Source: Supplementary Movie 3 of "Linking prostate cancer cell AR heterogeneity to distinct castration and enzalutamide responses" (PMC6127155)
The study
The authors compare human LNCaP prostate cancer cell clones that express the androgen receptor (AR) with matched clones in which AR was knocked out by CRISPR-Cas9, and test how each behaves with androgen or with the AR-blocking drug enzalutamide.

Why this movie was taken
It belongs to a set in which single cells are tracked by time-lapse microscopy. It follows one cell of the AR-knockout clone KO-03 in medium containing 2 µM enzalutamide. Green is GFP, used as a label to mark the knockout cells; it does not report AR or any activity. Fluorescence is overlaid on a phase (transmitted light) image. A red channel was also collected in these experiments, but the paper names no red marker for this clone in this movie. Single panel, 20x objective, one image every 2 h; the printed clock runs from 0 to 138 h over 70 time points. Scale bar 250 µm.

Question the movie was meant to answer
What does a single AR-knockout cell do over several days in enzalutamide: does it divide, stay undivided or die, and when?

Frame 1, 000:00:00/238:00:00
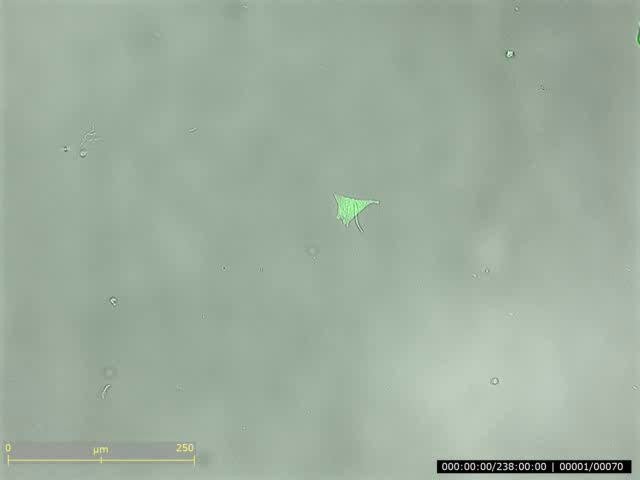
A single LNCaP prostate cancer cell, spread and attached to the dish, starts the experiment alive in interphase and without its androgen receptor (AR). In ordinary LNCaP cells, androgen-bound AR enters the nucleus and drives genes for luminal identity, survival and entry into the cell cycle. Enzalutamide competes for AR's ligand pocket and hampers its nuclear entry and DNA binding, so parental cells usually slow or arrest. This KO-03 cell lacks that target, so 2 µM drug should have little AR left to block; any proliferation would have to rest on AR-independent signals, though off-target drug effects remain possible. Tracking one cell separates division, quiescence and death, which population counts blur together.

The cell is flat and angular, about 60 µm across including a tapered process on one side and short points along its lower edge, which implies adhesions holding it under actomyosin tension. GFP fills the body, consistent with an intact membrane, but says nothing about AR or drug response. The cell shows neither mitotic rounding nor apoptotic blebbing. Its position within interphase cannot be read. It has almost no neighbours, only part of another GFP-positive cell at the field's edge, so it must manage with little contact or local paracrine support.

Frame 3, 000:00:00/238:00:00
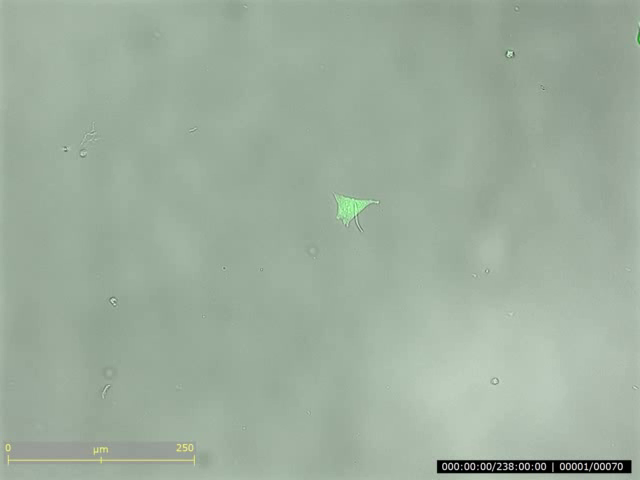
The knockout cell has had no time to respond: the clock still reads zero and this is the same first time point, so the identical outline, adhesion points and GFP fill say nothing about its stability in enzalutamide. It remains a single spread interphase cell, and whether it divides, stays undivided or dies is still open. Its unchanged shape cannot be read as drug-induced arrest. Even a cycling LNCaP cell typically spends a day or more in interphase between divisions, so a meaningful test needs many hours of tracking.

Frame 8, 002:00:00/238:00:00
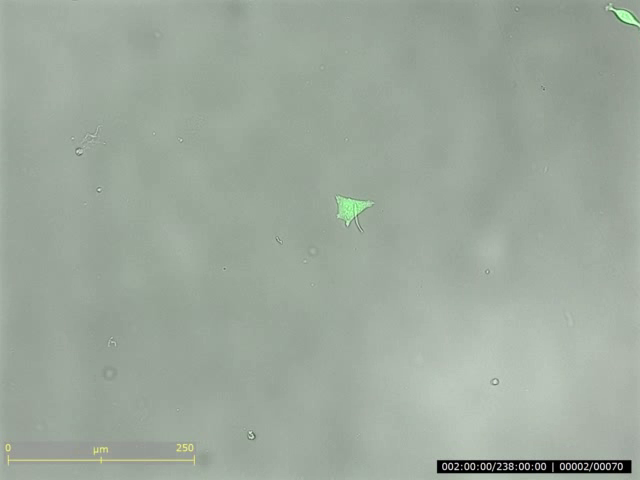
The tracked knockout cell is remodelling its adhesions while staying in interphase. Over two hours its tapered process draws in by roughly 8 µm and ends in a broader tip, and the short points along its lower edge reduce to mainly one. Focal adhesions at those tips are probably being released and rebuilt as actomyosin pulls on them. The body keeps its place, flat spread and GFP fill, so this is local edge turnover rather than migration, mitotic rounding or death. The curved rod across its lower edge lacks GFP and does not move, so it is probably debris rather than a process.

The neighbouring GFP-positive cell is more dynamic: its spindle-shaped front now reaches about 40 µm further into the field, by elongation, migration or both. Its hidden rear prevents a choice. Both cells therefore remain capable of shape change in enzalutamide, but two hours says nothing yet about proliferation.

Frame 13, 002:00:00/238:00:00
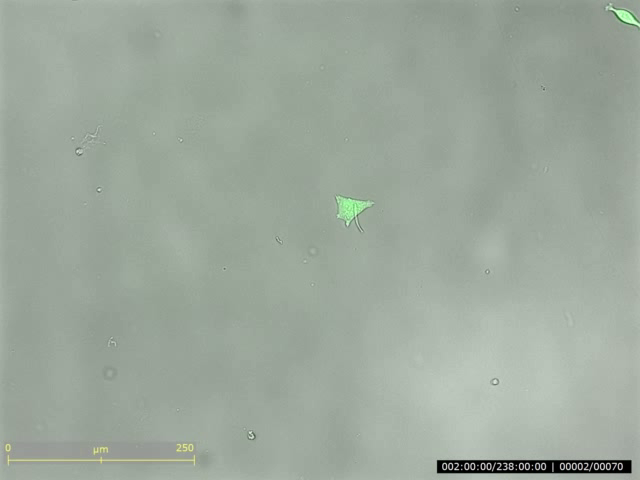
The knockout cell has had no further time to act: the clock still reads 2 h and this is the same second time point shown again, so its matching outline, broadened process tip and GFP fill are not evidence of a stable or arrested state. The neighbouring spindle-shaped cell is likewise unchanged for the same reason, which means its earlier advance cannot be read as having stopped.

The tracked cell is still one attached, spread interphase cell at 2 h in enzalutamide. Mitotic rounding in cultured human cells generally lasts about an hour or somewhat more, so with images 2 h apart a division could fall between two time points and show itself only as two daughters. Death usually leaves a lasting shrunken or fragmented remnant and would be harder to miss. Neither outcome has appeared, and the question of AR-independent proliferation remains open.

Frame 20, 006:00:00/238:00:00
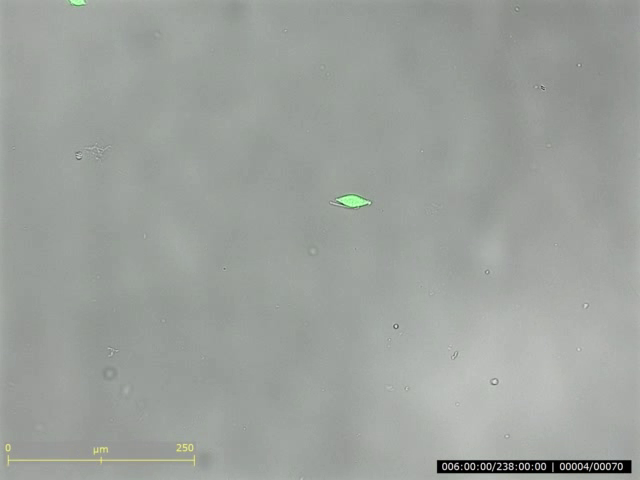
The knockout cell has given up its lower adhesions and contracted from a spread polygon into a two-ended spindle. Most of this happened by 4 h, when the body was narrow and ragged-edged. By 6 h its outline is smooth, about 50 µm long but only 20 µm wide, with roughly two-thirds of its earlier footprint. Actomyosin tension probably pulled the released edge in, leaving adhesions mainly at the two tips. GFP looks denser, as expected if the same cytoplasm is now thicker, so this need not mean more expression. LNCaP cells are often spindle-shaped, and with tips still anchored and no blebbing, this is neither mitotic rounding nor overt death; an enzalutamide effect cannot be separated from ordinary shape change.

The GFP-negative rod swung round to lie along the cell, so it is probably a fibre stuck to the cell surface and dragged by it.

The spindle-shaped neighbour has left the field by 6 h, while another GFP-positive cell enters at the opposite end of the upper edge, so cells here are motile. The tracked cell remains undivided.

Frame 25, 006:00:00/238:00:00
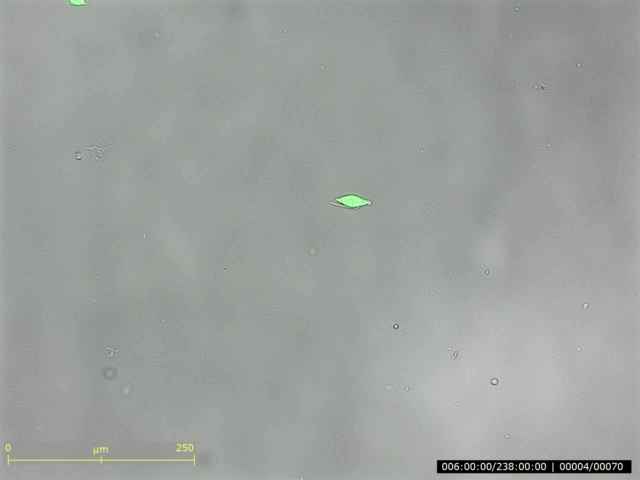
The knockout cell has had no further time to act: the clock still reads 6 h and this is the same fourth time point, so its identical spindle outline, anchored tips and GFP fill do not show that it has settled into a stable or arrested shape. The GFP-positive cell at the upper edge is unchanged for the same reason, so its entry cannot be read as having stalled.

At 6 h in enzalutamide the tracked cell is therefore still single, attached and undivided. Its narrowed form leaves two readings open: a passing contraction, after which it would spread again, or the start of detachment, which could precede either mitosis or death. Re-spreading, full rounding followed by two daughters, or a shrunken, blebbing remnant at later time points would separate these.

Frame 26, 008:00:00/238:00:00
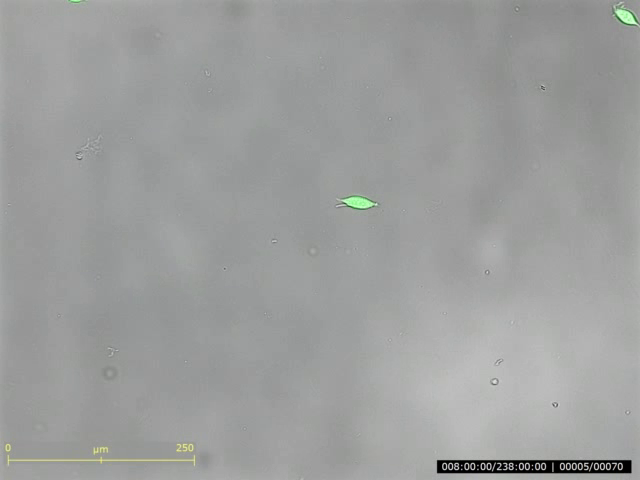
The knockout cell has stopped contracting and is now creeping along its own long axis as a polarised spindle. Its body moves about 8 µm toward one tip while keeping its length near 50 µm and width near 20 µm. The leading tip probably forms new adhesions while actomyosin pulls the rear forward. Two thin GFP-poor prongs trail behind: one is the presumed fibre, carried along with the cell, and the other may be a retraction fibre or narrow tail. Fixed marks on the dish stay put, so this is real movement.

Holding its shape while moving weakens the idea that the cell was starting to detach, but it has not re-spread either. Without rounding, blebbing or loss of GFP, it remains alive and undivided at 8 h in enzalutamide.

A spindle-shaped GFP-positive cell enters at the corner nearest where the first neighbour left, perhaps the same cell returning, while the other upper-edge cell has nearly withdrawn. Motility is therefore shared here, and says nothing about proliferation.

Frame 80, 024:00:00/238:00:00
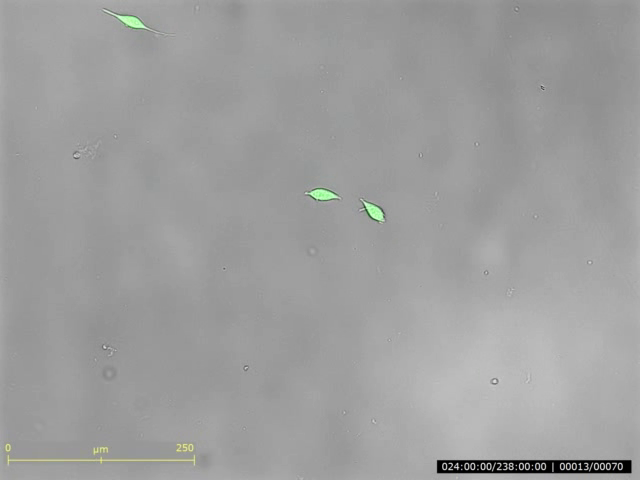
The AR-knockout cell has divided in enzalutamide, and both daughters are alive. At 10 h it was still an anchored spindle; by 12 h it had become two similar-sized, GFP-filled spheres about 17 µm across and still touching. Rounding, chromosome separation and furrowing therefore took less than about 2 h between images, so there is no sign of a prolonged mitotic arrest. The touching spheres look like late cytokinesis or just after.

The daughters rebuilt adhesions quickly: by 14 h they had spread with several pointed protrusions, and by 16-18 h they were stretched end to end. By 20 h they had come apart into short spindles roughly 55 µm from each other, probably as traction in opposite directions broke their contact and any remaining midbody bridge. They then lengthened again, so at 24 h each is about 45-50 µm long and the gap has narrowed to roughly 25 µm.

Mitosis and cytokinesis therefore do not need AR here. However, a cell dividing this soon had probably passed G1 before filming began, so whether the daughters can start and finish a whole cycle in the drug is the stronger test. The upper-edge neighbour, now fully in view with long processes, remains undivided.

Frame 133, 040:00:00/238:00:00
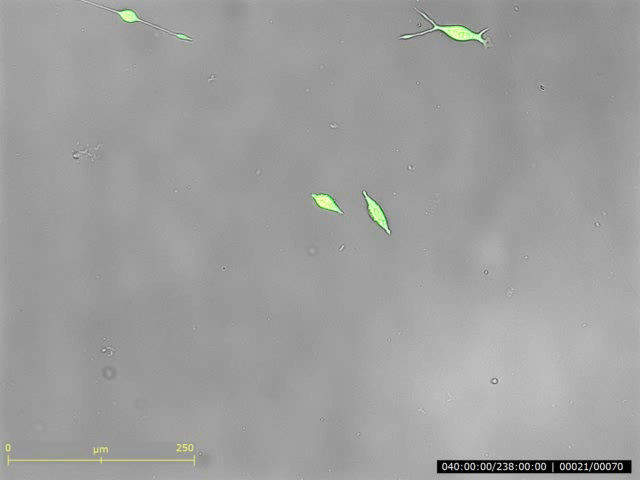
Both knockout daughters remain alive and in interphase about 28-30 h after their birth, with no second division yet. LNCaP cycles often last longer than this, so they may be cycling slowly or arrested. They stay close together as anchored spindles whose lengths change reversibly. One stretches to about 70 µm by 28-30 h and shortens again to about 50 µm by 38-40 h; its sister does the reverse, growing from about 45 µm to nearly 80 µm at 36 h and about 65 µm at 40 h, probably by extending adhesions at both tips.

The second sister's surface turned knobbly at 32 h, was nearly smooth at 34 h, blebbed again at 36 h and settled by 40 h while the cell kept its GFP and its anchored tips. This suggests repeated, reversible actomyosin-driven blebbing, since apoptotic blebbing usually ends in shrinkage or fragments.

A rounded GFP-positive cell about 32 µm wide appears at 30 h, attaches with pointed processes by 32 h, then migrates toward the upper edge, drawing out a long tether with a GFP-filled bead by 36 h. By 40 h it has begun to move back, leaving a forked process. It probably came in loosely attached from beyond the field, where a granular edge shows at 28 h, but its origin is unseen. The older upper-edge neighbour, or a replacement, looks rounded at the edge at 30 h and is a spindle again by 32 h, so a division with a hidden sister is possible. Signal from the unassigned second channel probably mixes with GFP in some cells, but cannot be interpreted.

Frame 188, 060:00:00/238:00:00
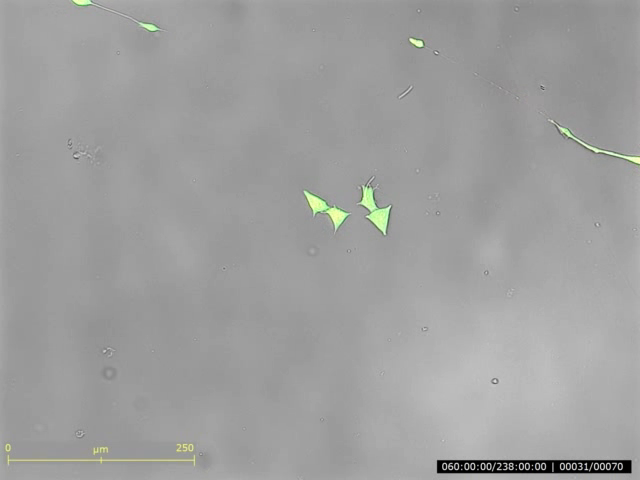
Both knockout daughters have completed a full cell cycle in enzalutamide, making four living granddaughters. One daughter is a spindle at 46 h and a constricted, two-lobed pair at 48 h; its sister is a spindle at 50 h and divided spheres at 52 h. Counted from their birth at 10-12 h, their cycles last about 34-38 h and 38-42 h, and each mitosis passes within about 2 h. The arrest I left open at 40 h is now ruled out: G1 entry, S phase and mitosis all proceeded in the drug, probably on AR-independent growth signals. The later-dividing sister had blebbed earlier, so its division supports reversible blebbing rather than apoptosis. At 52 h one of its daughters carries an extra large lobe that is gone by 54 h, when just two flat cells remain; it was probably a passing bleb of late cytokinesis, not a third daughter.

The granddaughters quickly rebuild adhesions and spread into GFP-filled triangles or polygons. The earlier pair separates by 52 h and touches again by 58 h, so contact is reversible.

The neighbour that had arrived rounded at 30 h crawls about 300 µm away from the upper edge, its body just leaving the field by 58-60 h, and draws its forked former process into a long tether. The tether thins to a beaded strand and breaks. One bead is carried along toward the cell, while a swelling that had been growing in one tip of the fork since about 42 h is left behind as a GFP-positive piece about 20 µm long: cytoplasm shed from a process, not a daughter cell.

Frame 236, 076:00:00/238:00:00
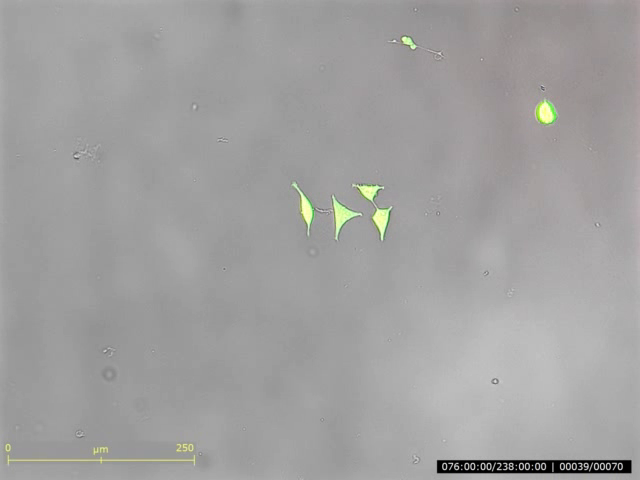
All four granddaughters of the knockout cell are alive and in interphase 24-30 h after birth, and none has divided again. Since their mothers' cycles took about 34-42 h, this is no sign of arrest. They are moving apart: one pair loses body contact by 64 h. The thin GFP-poor strand between them hangs from one cell with a free end at 66 h, so it is probably a carried fibre rather than a link. One of this pair becomes a spindle about 70 µm long, while its sister grows from about 35 to 60 µm in length. The other pair pulls back to a narrow bridge, probably stretched membrane at a contact.

The far-travelled neighbour reverses direction: the end facing back toward the group extends branches by 62-64 h, its body follows into the field, and by 68 h it has contracted into a bright ball about 30 µm wide. Apart from brief short points at 74 h it stays round through 76 h, too long for ordinary mitosis. Delayed mitosis, poor adhesion or early death are all possible.

The small GFP-positive piece rounds up by 64 h, then extends thin processes at 74-76 h. Because it was pinched from the tip of a process, it is most likely a nucleus-free cytoplast that keeps a working cytoskeleton.

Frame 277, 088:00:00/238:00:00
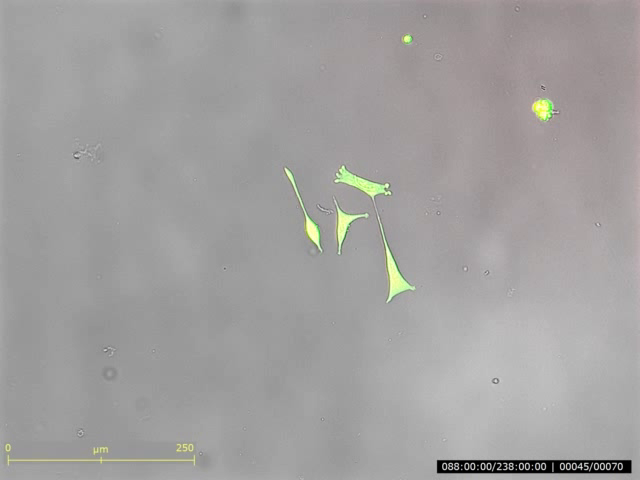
All four knockout granddaughters remain alive and undivided, one pair now about 40-42 h old and the other about 36-38 h. They are within the 34-42 h range at which their mothers divided, so this is not yet evidence of arrest. One cell migrates about 75 µm from its sister, fanning out a broad front while its rear becomes a tether about 70 µm long. Traction at the front probably outpaces release of the rear contact. The sister spreads abruptly between 84 and 86 h. The outer spindle extends to about 120 µm, its body gathering at one end by 88 h. The GFP-poor strand beside it now lies free of both cells and stays put, as expected of a shed fibre.

The rounded neighbour becomes a cluster of lobes between 86 and 88 h, after about 20 h as a ball. It keeps its GFP and sheds no fragments, so this shows vigorous cortical blebbing; early apoptosis is possible, perhaps after failed mitosis or lost adhesion, but blebbing in a poorly attached living cell fits too. The small GFP-positive piece retracts its processes by 80 h and stays a sphere about 13-15 µm wide, probably a failing cytoplast.

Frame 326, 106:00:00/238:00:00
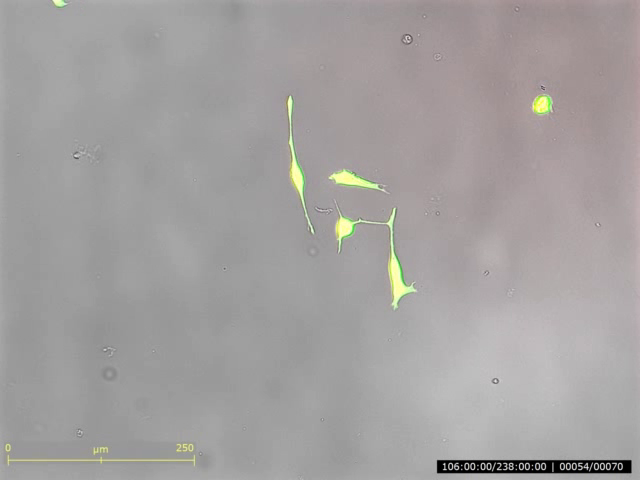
The four knockout granddaughters remain alive, motile and undivided at about 54-60 h old, past the 34-42 h their mothers took. Their cycles have lengthened, but slow cycling cannot yet be told from arrest. One rounds up by 106 h with its thin processes still anchored, so early mitosis or simple contraction could explain it.

The cell that had crawled away loses its tether to its sister by 90 h and reverses polarity by 92 h: its ruffled front now faces the group and a tether trails behind. There it touches a process of the cell that later rounds. Its body retreats again by 100 h, while a strand between the two stretches and later fills with GFP. By lineage these are cousins and the strand starts at this new contact, so it is an adhesive process rather than a cytokinetic bridge. The outer spindle reaches nearly 190 µm, and its body advances about 80 µm along it by 102-104 h before slipping back slightly.

The small piece loses its GFP abruptly between 100 and 102 h, leaving a granular ghost, so its membrane has probably ruptured. The lobed neighbour becomes compact again within a few hours and keeps its GFP, so the blebbing episode did not end in fragmentation and apoptosis remains unproven.

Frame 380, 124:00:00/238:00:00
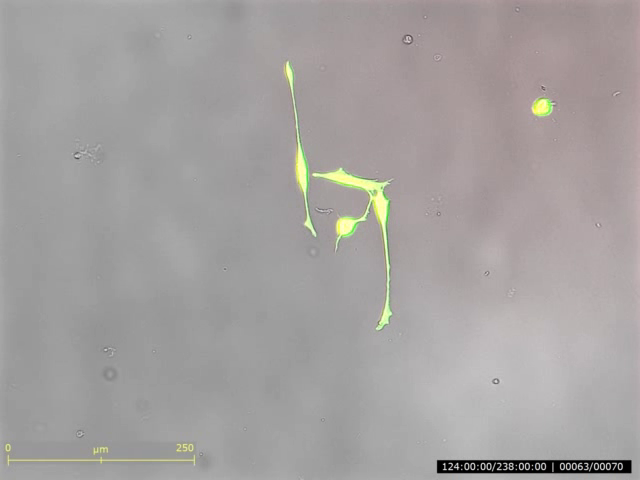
The four knockout granddaughters are alive and still undivided at about 72-78 h old, far past the 34-42 h their mothers took. This strengthens the case for marked slowing or arrest, although neither cause nor reversibility is visible. The cell that had rounded by 106 h spread into a triangle by 112-114 h, then partly rounded again by 122-124 h without dividing, so the first rounding was contraction, not mitosis.

Its cousin moves its body about 90 µm along its own anchored process, mostly by 114 h. Actomyosin probably hauls the cytoplasm toward the adhesions near the group while the other end stays attached. That end is not passive: from 116 h it thickens, flares and pushes about 20 µm further out, so the cell is left with a roughly 150 µm process. It meets a third cell by 114 h and keeps that contact. The outer spindle grows to about 235 µm. In other work, LNCaP cells deprived of androgen grow neurite-like processes longer than twice the cell body within about 8 days (PMC7349866), but shape alone does not establish neuroendocrine change.

The neighbour rounded since 68 h still holds GFP, so its membrane is probably intact; prolonged detachment or stalled, slow death remain possible.

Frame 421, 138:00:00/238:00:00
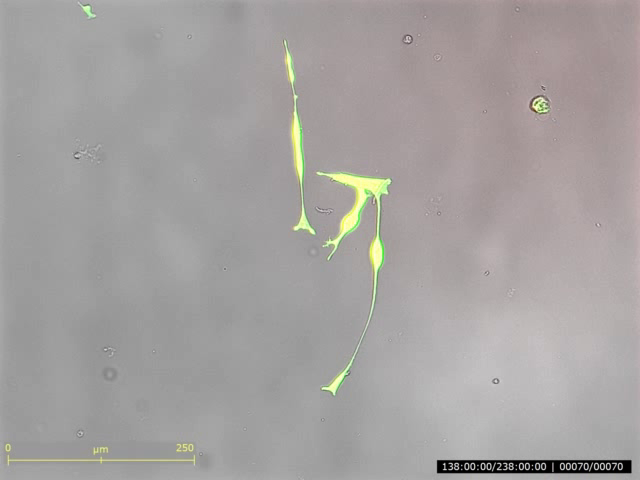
The four knockout granddaughters end the movie alive, attached and undivided at about 86-92 h old, at least twice their mothers' cycle times. The founder therefore managed two rounds of division in enzalutamide without AR, then its lineage slowed strongly or arrested. Drug, low density and other causes cannot be separated without an untreated comparison.

The partly rounded cell re-spreads into a spindle and by 134 h forms a broad contact with its neighbour, so that rounding too was contraction. The long-tailed cell reverses: its body slides about 60 µm back along its process, mostly by 130-132 h, while the far tip advances about 110 µm and flares. The far end is thus a competent, growing end that now draws the body back, probably extended by microtubules and new adhesions. The outer spindle reaches about 260 µm.

The unrelated neighbour, round since 68 h, abruptly loses most of its GFP between 126 and 128 h, leaving a granular remnant. Its membrane has probably ruptured, making this a slow death by an unseen route.

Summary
In ordinary LNCaP cells, AR drives survival and proliferation, and enzalutamide blocks it. This knockout cell lacks that target, so its growth probably relied on AR-independent signals. The founder contracted from a spread polygon into a spindle by 6 h, then divided between 10 and 12 h. Its daughters rebuilt adhesions, separated by 20 h and completed full cycles, dividing at 46-48 h and 50-52 h (about 34-42 h after birth). Each of the three divisions went from anchored spindle to two bodies within about 2 h, so mitosis itself was not visibly delayed. The four granddaughters then stayed undivided to 138 h, when they were about 86-92 h old. They remained attached and motile: by 88 h they were extending long processes, and by 138 h one spanned about 260 µm and another had slid its body back and forth along its own process. Blebbing in one daughter at 32 and 36 h was reversible, and temporary rounding in one granddaughter at 106 and 124 h ended in re-spreading, not mitosis. An unrelated neighbour rounded by 68 h and lost most of its GFP at 126-128 h, so it probably died.

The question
The movie answers clearly for this one cell: it divides in enzalutamide, and no lineage member visibly dies. One cell at 10 h becomes two by 12 h, three by 48 h, then four by 52 h (all present at 138 h). Chromosome separation falls between images, but cytokinesis or its immediate aftermath is caught at 12, 48 and 52 h. AR is therefore not required for either round here, and the second is the stronger evidence because both daughters cycled entirely in drug. The movie answers only partly whether proliferation is sustained, since the granddaughters may be slow or arrested when filming ends. The study's companion movies agree as far as single cells can: an AR-knockout KO-16 cell in the same drug also made four cells (two by 8 h, the next divisions at about 30-36 h), whereas one AR-expressing AR-30 cell stayed single for about 140 h and another rounded up by about 26 h in a movie described as showing it dying. Without untreated cells, none of this shows how much the drug itself changes the rate.

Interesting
First, all four granddaughters outlasted their mothers' cycle times without dividing, while at least two became greatly elongated. The KO-16 lineage also stopped at four cells, with no further division visible from about 48 to 142 h, so the late slowing is not a quirk of this clone. A shared cause such as low density, imaging light, ageing medium or an AR-independent drug effect is plausible, as is a drug-tolerant, neurite-like or senescent state. Long processes alone do not mark loss of AR, because the dying AR-30 cell also made them. The slowing is clear but its cause is not. A live cell-cycle reporter, lineage markers, and untreated, medium-change and drug-washout controls would help.

Second, one cell's body travelled about 90 µm along its process by 124 h and then about 60 µm back, while the far tip grew. Its nucleus and cytoplasm probably move between competing adhesive ends. I am fairly sure of the movement but not of the mechanism; labelled nuclei, microtubules and adhesions, with myosin or dynein inhibition, would test it.

Third, the neighbour shed a piece of its process tip that rounded, put out thin processes at 74-76 h and lost its GFP at 100-102 h, and the neighbour itself kept its GFP for about 58 h after rounding, despite a passing burst of blebbing at 88 h. The piece was probably a nucleus-free cytoplast that stayed active for about a day. The cell suggests slow death after detachment or stalled mitosis, with moderate confidence in death and low confidence in its route. Histone, caspase and membrane-integrity reporters would distinguish these.

